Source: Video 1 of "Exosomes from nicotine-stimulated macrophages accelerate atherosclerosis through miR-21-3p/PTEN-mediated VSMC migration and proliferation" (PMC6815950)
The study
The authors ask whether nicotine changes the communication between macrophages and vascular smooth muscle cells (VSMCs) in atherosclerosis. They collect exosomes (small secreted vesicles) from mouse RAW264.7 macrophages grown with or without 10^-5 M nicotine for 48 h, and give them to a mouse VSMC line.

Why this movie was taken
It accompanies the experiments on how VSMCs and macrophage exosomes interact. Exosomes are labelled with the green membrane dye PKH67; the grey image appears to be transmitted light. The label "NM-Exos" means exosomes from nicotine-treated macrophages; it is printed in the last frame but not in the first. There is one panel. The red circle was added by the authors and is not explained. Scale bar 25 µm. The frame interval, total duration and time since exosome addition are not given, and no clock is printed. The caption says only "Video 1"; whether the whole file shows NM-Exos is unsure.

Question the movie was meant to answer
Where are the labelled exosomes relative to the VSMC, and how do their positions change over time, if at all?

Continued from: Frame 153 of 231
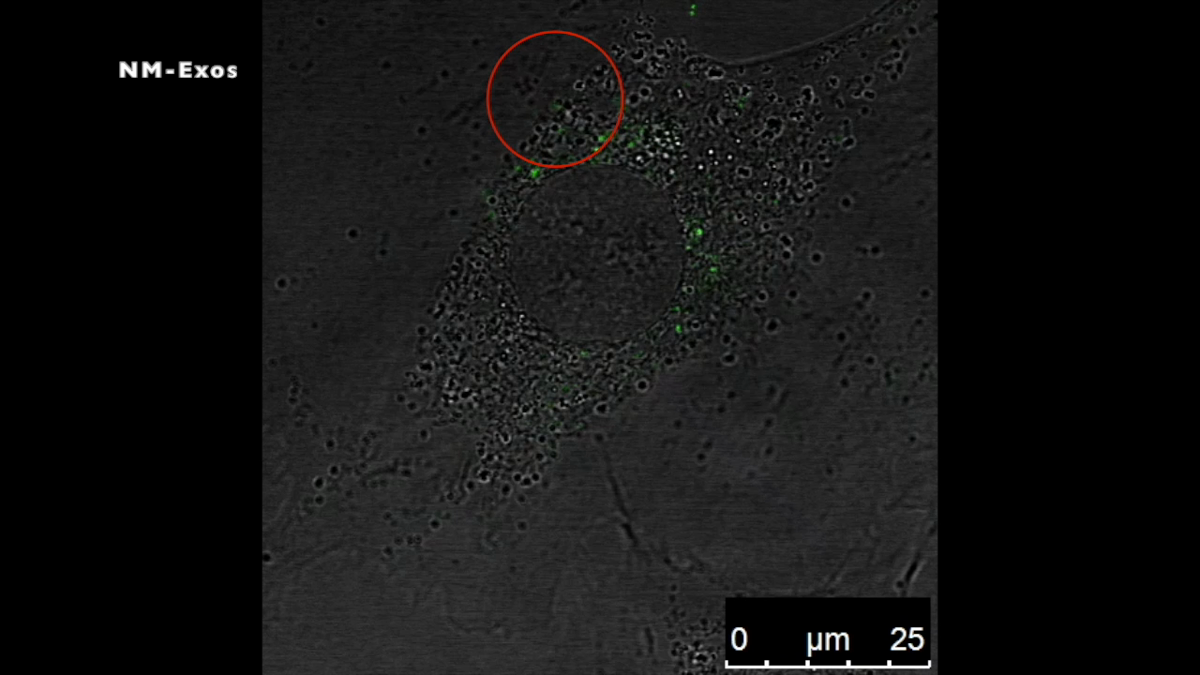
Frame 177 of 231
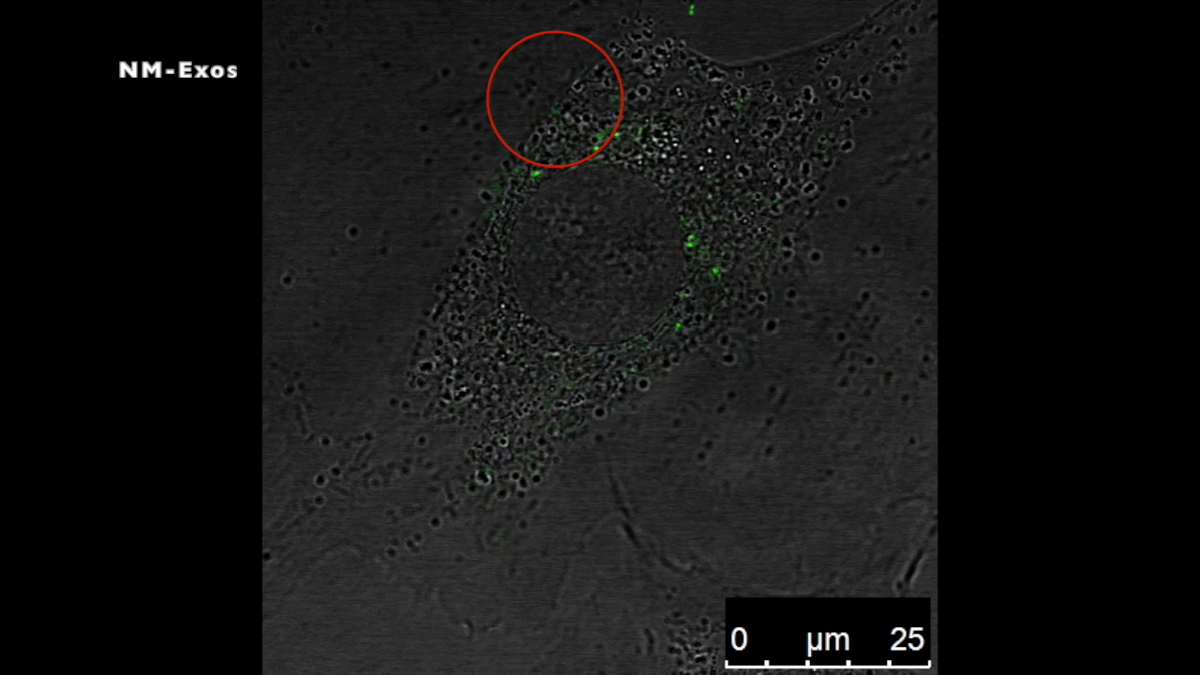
The smooth muscle cell keeps its labelled compartments beside the nucleus, but the nuclear-edge compartment is now more mobile than the word "tethered" implied. Over three image changes it resolves into two or more close PKH67 spots, and its brightest part shifts about 1.5 µm along the envelope, not in from the periphery. A cluster of endosomes sliding together on local microtubules would fit. So would one member dimming as its neighbour brightens, because the spots are barely resolved.

The punctum just outside the cluster brightens while staying within about half a micrometre, and the streak lower on that side becomes separate spots, dims, then recovers as a compact spot. Closely packed neighbours at slightly different depths explain that better than a tubule. The nuclear border there also looks sharper, so a small focus change may contribute.

Near the circle, a second spot joins the persistent one at the nuclear margin for one image, then is gone. The outer circled punctum remains faint but steps about 0.7 µm toward the nucleus in the latest image, its largest single move so far, so it is no longer simply tethered. The second circled punctum stays within half a micrometre. The nucleus still excludes label.

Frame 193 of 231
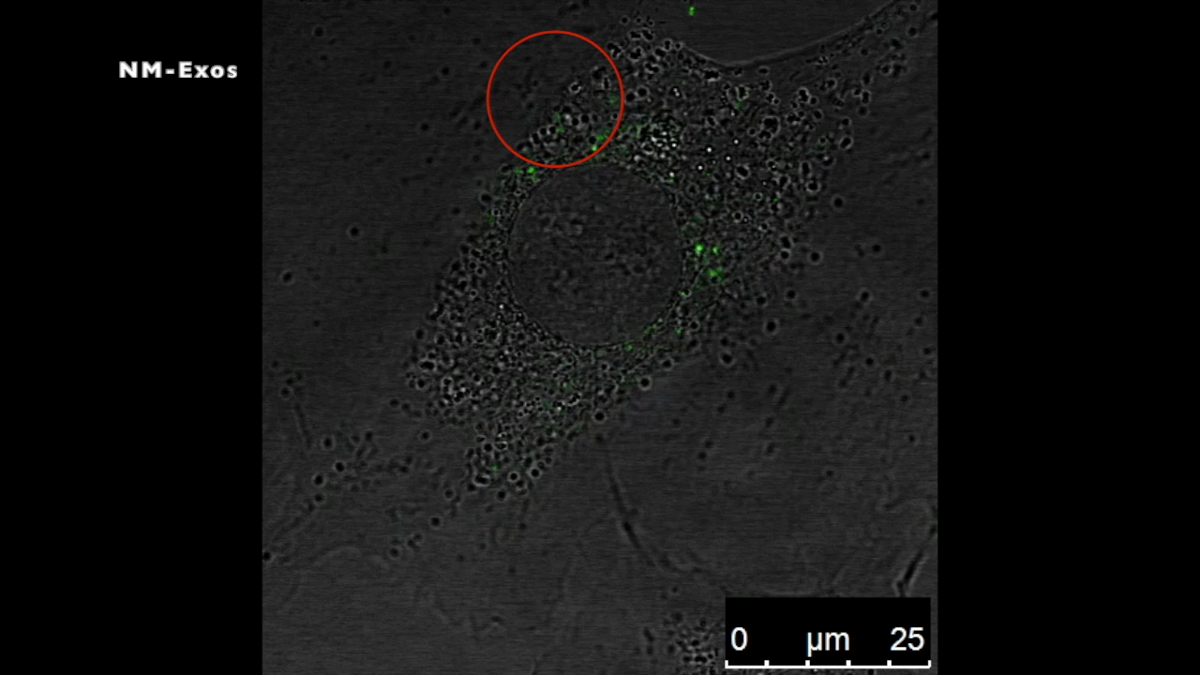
The smooth muscle cell still keeps its PKH67 store next to the nucleus, but in the latest image its main compartment moves slightly outward. The nuclear-edge cluster holds through the first image change, then becomes one bright spot about 1 µm farther from its old site, leaving a narrow gap to the envelope. A second spot brightens beside it, toward the neighbouring punctum, which stays within about half a micrometre. Endosomes stepping back and forth on microtubules would fit. However, the nuclear outline sharpens and narrows slightly in the same image, so a different optical plane, showing other members of the cluster, is equally plausible. Either way, the compartment is not firmly attached to the envelope.

Lower on that side, one spot dims while weak label appears along the nuclear margin. On the side nearest the circle, the pair persists, its inner member shifting under 1 µm and its outer one nearly fixed. The outer circled punctum moves another 0.7 µm toward the nucleus and now lies within the edge of the granular zone, only about 1.5 µm from the second punctum, which has barely moved. Carriage by a motor, or granular cytoplasm drawing in and taking the label with it, could both do this. The nucleus remains nearly label-free.

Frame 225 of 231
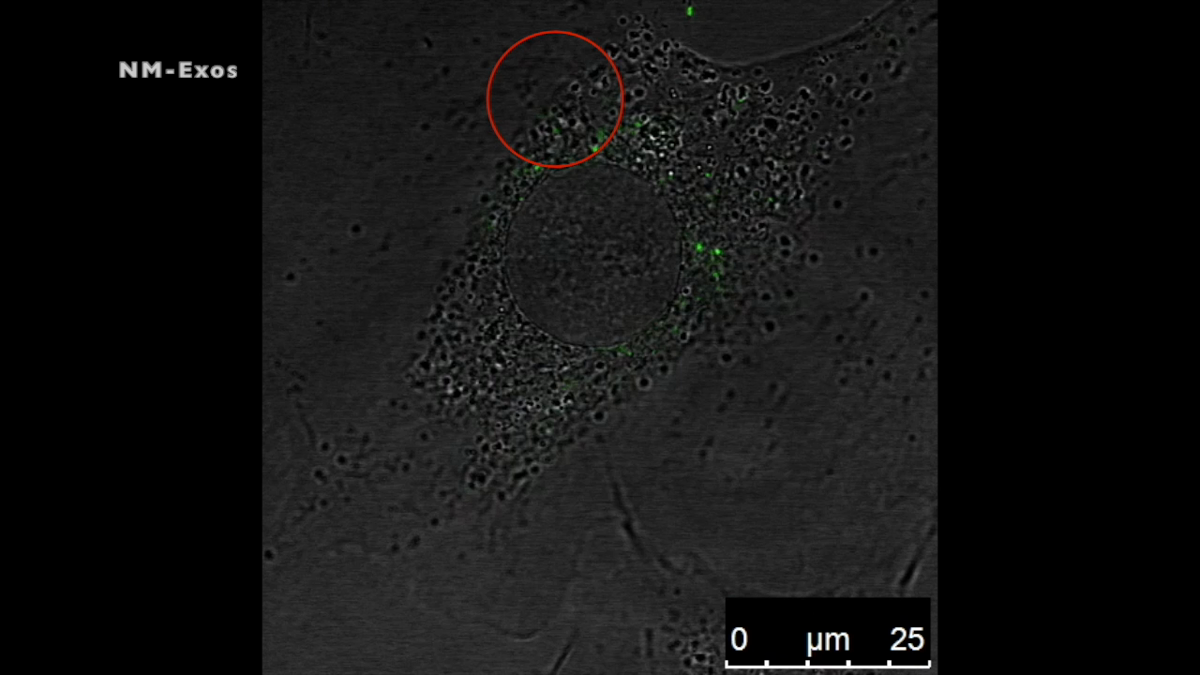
The smooth muscle cell ends this stretch with its PKH67 store still beside the nucleus, its members stirring without net inward flow. The main compartment dims through two image changes, then recovers as two compact spots about 2 µm apart, almost exactly where they began. Its earlier outward shift has therefore persisted, and two separate endosomes held near the envelope fit better than a fusing or dividing one. The lower neighbouring punctum weakens as they brighten. The nuclear outline is sharpest in the latest image, so depth probably contributes to these opposite changes.

Weak label forms a broken line along the lower nuclear margin, then shrinks to a short streak, perhaps small endosomes passing through the optical plane.

The punctum at the circle's nuclear-side edge stays fixed. The outer circled punctum makes no further approach and fades almost to background within 1 µm of its last site. The brighter spot that remains deeper among the granules is the second circled punctum, nearly unmoved, not the outer one carried inward. The nucleus remains nearly label-free.

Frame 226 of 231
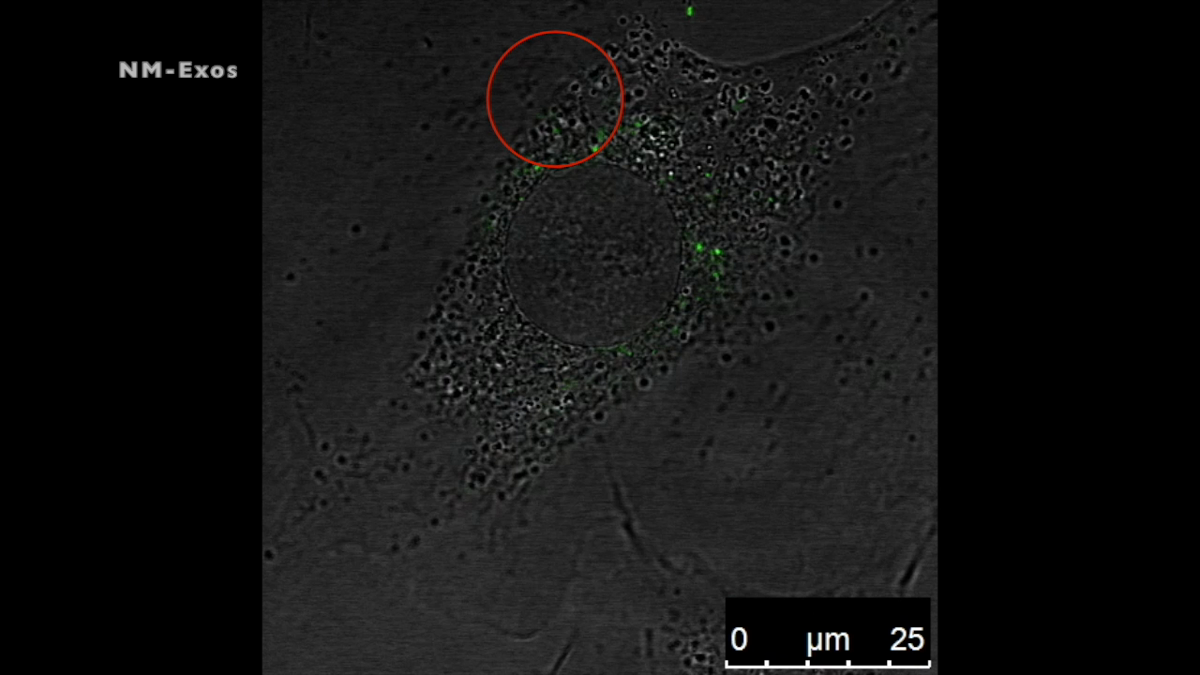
The smooth muscle cell shows no visible change here: the PKH67 pair beside the nucleus, the weaker label along the lower nuclear margin, the faint circled punctum and even the unlabelled granules all keep their positions. Granules in this cell have shifted at nearly every earlier image change, so such complete stillness most likely means the same image is being held, not that transport has paused. It therefore adds no evidence for tethering.

Label is retained mostly in the granule-rich cytoplasm around the nucleus, probably in endosomes or lysosomes, with local movement and almost none over the nucleus. The outer circled punctum has crept about 2 µm inward, but the labelled population as a whole shows no inward flow.

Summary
The vascular smooth muscle cell holds PKH67-labelled material mainly in its granule-rich perinuclear cytoplasm, probably in endosomes or lysosomes. Much of the label was there by frame 1, so docking and entry were not filmed. In other work, smooth muscle cells took up macrophage exosomes mainly by macropinocytosis (PMC6541659), and endothelial cells carried vesicles to the perinuclear region (PMC9982592). A compartment beside the nucleus persists throughout. It changes from a bright spot with a weaker neighbour to a strand (frame 49), then to a pair (frame 226), displaced about 4 µm, mostly along the envelope.

Movement is mostly confined, but not entirely. The outer circled punctum can be followed from image to image: it hovers near its start until about frame 113, then creeps inward in steps under 0.7 µm, ending about 2 µm closer to the nucleus by frame 193 before fading. A second punctum in the circle, visible from about frame 9, is a separate one; it slides about 2-3 µm, mostly parallel to the nuclear margin. A punctum just outside the main compartment comes 2-3 µm nearer the nucleus between frames 25 and 97, then drifts back about 1 µm. The mean distance of label from the nuclear centre stays near 15 µm, so the population shows no net inward flow. Total label falls by about 45%; bleaching, focus and dye loss cannot be separated.

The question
The movie answers this partly. PKH67 puncta lie mostly among perinuclear granules, with a few at the margins and almost none over the nucleus. They rearrange locally, and the circled one moves slowly inward by about 2 µm (compare frames 113, 145, 177 and 193), at first next to and then within the edge of the granular zone. One optical view cannot separate internalized from surface-bound label, and lipophilic dyes including PKH67 can reach cells on proteins and lipoproteins without vesicles (PMC5699187). With no clock, speed and uptake rate remain unknown. A companion movie labelled M-Exos, probably exosomes from untreated macrophages, also shows perinuclear puncta in one cell, with label falling by about half; one punctum there appears to travel about 7 µm in five image changes. One cell each, with unknown intervals, supports no nicotine effect.

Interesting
1. Unlabelled granules also creep. On the thick-cytoplasm side many move 0.5-1.3 µm toward the nucleus and on the opposite side about 0.4 µm, while part of the lower granule mass moves outward. Unlabelled granules beside the circled punctum move in by about 1 µm with it, while those just outside stay nearly still. Stage drift would not do this, so cell contraction or retrograde actin flow may carry granules, and perhaps the label, inward. Confidence is moderate. Tracking with labelled actin, with and without blebbistatin or nocodazole, would separate flow from microtubule transport.

2. Granules in the thick cytoplasm on the circle's side of the nucleus look larger and more ring-like by frames 177-226. They could be swelling endosomes or lysosomes, or lipid droplets. Confidence is low, because focus also changed. Z-stacks with LysoTracker and a neutral-lipid dye, plus untreated cells, would test this.

3. Compartments beside the nucleus persist while shifting along it, suggesting retention near a microtubule-organizing centre. Confidence is low to moderate. Rab7, LAMP1 and centrosome markers would test it, with a luminal exosome cargo reporter to ask whether cargo escapes.

